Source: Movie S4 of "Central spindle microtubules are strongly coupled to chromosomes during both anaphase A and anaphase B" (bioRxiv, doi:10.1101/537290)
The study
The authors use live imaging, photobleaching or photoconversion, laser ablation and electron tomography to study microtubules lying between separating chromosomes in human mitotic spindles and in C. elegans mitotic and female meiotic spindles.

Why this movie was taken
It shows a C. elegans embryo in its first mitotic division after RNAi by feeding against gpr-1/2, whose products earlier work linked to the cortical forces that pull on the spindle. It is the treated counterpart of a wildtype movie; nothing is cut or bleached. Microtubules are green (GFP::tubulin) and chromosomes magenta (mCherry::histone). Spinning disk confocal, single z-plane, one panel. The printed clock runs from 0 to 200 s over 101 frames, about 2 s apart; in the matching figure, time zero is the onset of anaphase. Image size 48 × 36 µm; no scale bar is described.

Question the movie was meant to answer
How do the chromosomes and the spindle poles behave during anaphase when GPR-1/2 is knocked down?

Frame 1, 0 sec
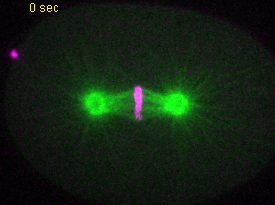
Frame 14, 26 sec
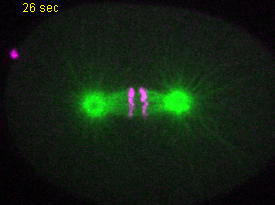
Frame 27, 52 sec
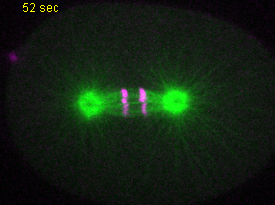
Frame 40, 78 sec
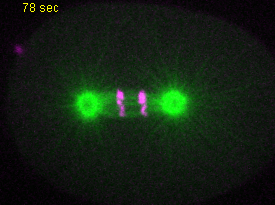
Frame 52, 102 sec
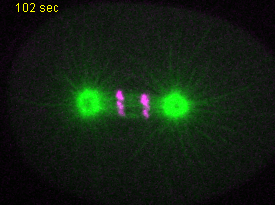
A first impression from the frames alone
Anaphase switches from chromosome-to-pole shortening to elongation at fixed half-spindle length. Seen: the sister gap opens to about 3.9 µm by 78 s while the poles part by well under 1 µm. From about 128-154 s chromosome-to-pole distance holds near 5.1 µm, and chromatids and poles part together. Established: one-cell C. elegans anaphase is usually described as dominated by cortically driven pole separation. Inference: weak cortical pull may expose a poleward component that wildtype pole motion hides or offsets. Half-spindles may shorten until they meet a limit, such as the centrosome's dense shell or loss of kinetochore-side depolymerisation, and then transmit midzone growth to the poles. A yielding half-spindle that later stiffens would look the same.

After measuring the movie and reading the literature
Half-spindles shorten early, then hold their length
In one worm embryo with weak cortical pulling, chromosomes approach the spindle poles for about 100 s and then nearly stop approaching while the spindle keeps slowly lengthening; the change is gradual, and the source paper already plots it as an average of 8 embryos.

First, what could not be tested. The late plateau can be measured in only one movie (1 of 1), in one focal plane, and nothing in these files tests why the half-spindle stops shortening or what moves the poles late.

What is seen: when cortical pulling is weakened by gpr-1/2(RNAi), the sister chromatids of this embryo first approach their poles and later hardly do so. I re-tracked the movie with circle fits to the outward aster edges, because whole-aster centroids are dragged inwards by half-spindle tubulin. The first reader's numbers hold. The sister gap is 3.9 µm at 80 s while the poles have parted 0.4-0.6 µm, and chromosome-to-pole distance falls from about 6.8 to 5.1 µm, then changes little. The ratio of gap to pole distance, which rigid tilt cannot change, confirms the shortening.

The word 'switches' is not established. A smooth decay of about 65 s and a two-line break fit about equally. Elongation does not wait for shortening to end: pole separation is fastest in the first 36 s (about 1 µm/min), pauses at 36-84 s and returns at 0.4-0.7 µm/min. That pause favours the reader's handover, but in the source's mean of eight embryos it is only a slowing, and the poles do not clearly accelerate as shortening ends (read by eye).

The finding is largely in print. Fig. 4B plots the fall and the flat stretch near 5.2 µm, though the text says the distance 'continuously decreased'. It also plots the wildtype dip and recovery, which Movie S3 reproduces. A 2025 preprint I opened, PMC12621997, describes the early poleward phase in wildtype, its prolongation at reduced speed in gpr-1/2(RNAi), its near loss without KLP-7, and restraint by spindle tension. It supports the guess that weak cortical pull exposes a poleward component. The guess that a limit is met and midzone growth is then passed to the poles is untested.

Movie S5, one embryo with a cut midzone, gives a weak lead. Chromosome-to-pole distance keeps falling after the cut and the poles draw together. A tilt-insensitive check cuts this back: shortening may be only 0.3 µm/min, slower than before the cut and probably slower than in the uncut spindle. So some shortening may be independent of the midzone, but midzone push is not excluded as a contributor. The source plots chromosome distance alone for this experiment.

Overall: real, gradual as far as can be told, and already plotted.

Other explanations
1. Shortening meets a hard limit (dense centrosome shell, or loss of depolymerisation), then midzone growth is transmitted to the poles. For: C-P flattens near 5 µm; S4 poles restart after a pause. Against: no clear pole acceleration in the n=8 mean; more than 2 µm remains between the fitted aster edge (radius up to 2.9 µm) and chromatin centre. Untested; about 20%.

2. Yielding half-spindle squeezed by midzone push, later stiffening. The only test available is S5 (1 embryo). After the midzone cut C-P still falls, at -0.7 to -0.8 µm/min as measured, rather than lengthening. But this does not refute the rival: if all loss of pole distance is tilt, C-P falls at only -0.32 and the gap opens at +0.64; the tilt-insensitive ratio rises at 0.045/min after the cut against 0.114-0.126/min in uncut S4 at a similar gap. Part of the shortening may need the midzone. KLP-7 dependence favours active shortening. About 15%.

3. Tilt or a shifting apparent pole centre. For the shortening below 3%: ratio test, four edge settings, n=8 mean. For part of the 36-84 s pole pause, perhaps 25%.

4. Residual GPR-1/2 or other pulling on astral microtubules drives late pole motion instead of midzone growth. Not excluded; about 40% as a contributor.

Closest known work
PMC12621997 (Dias Maia Henriques et al., bioRxiv 2025; opened) is nearest after the source. Same: 4D tracking shows early poleward motion (0-50 s) in one-cell C. elegans anaphase, then anti-poleward motion; with gpr-1/2(RNAi) (n=17) poleward motion continues at reduced speed; KLP-7 drives it, KLP-18 opposes it, tension restrains it; midzone ablation in control zygotes (n=27) gives sustained poleward motion. Different: late velocity is taken at 50-100 s, tracking covers 150 s, and the passages read describe continued motion, not a plateau. What is left as new: only an explicit statement of the plateau that Fig. 4B of the source already draws.

PMC5437269 (Redemann 2017) and PMC7101234 (male meiosis): abstracts seen in search only, not opened. Nahaboo 2015 and Oegema 2001: cited by the source, not found by search, not opened.

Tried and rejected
- Whole-aster centroids as poles: biased inwards early, shifting early C-P by up to about 1 µm; replaced.
- A sharp break as clearly better than a decay: not supported; nor is the decay clearly better.
- Tilt as cause of the shortening in S4: rejected by the ratio.
- My earlier reading that shortening after the S5 cut runs at the uncut rate: withdrawn; the ratio test gives 0.045/min against 0.114-0.126/min in uncut S4.
- Duplicate frames: none.
- S6 as a wildtype repeat: inconclusive before its cut; unusable after.
- High-threshold circle fits in S3: 41 of 101 frames failed; lower settings used.

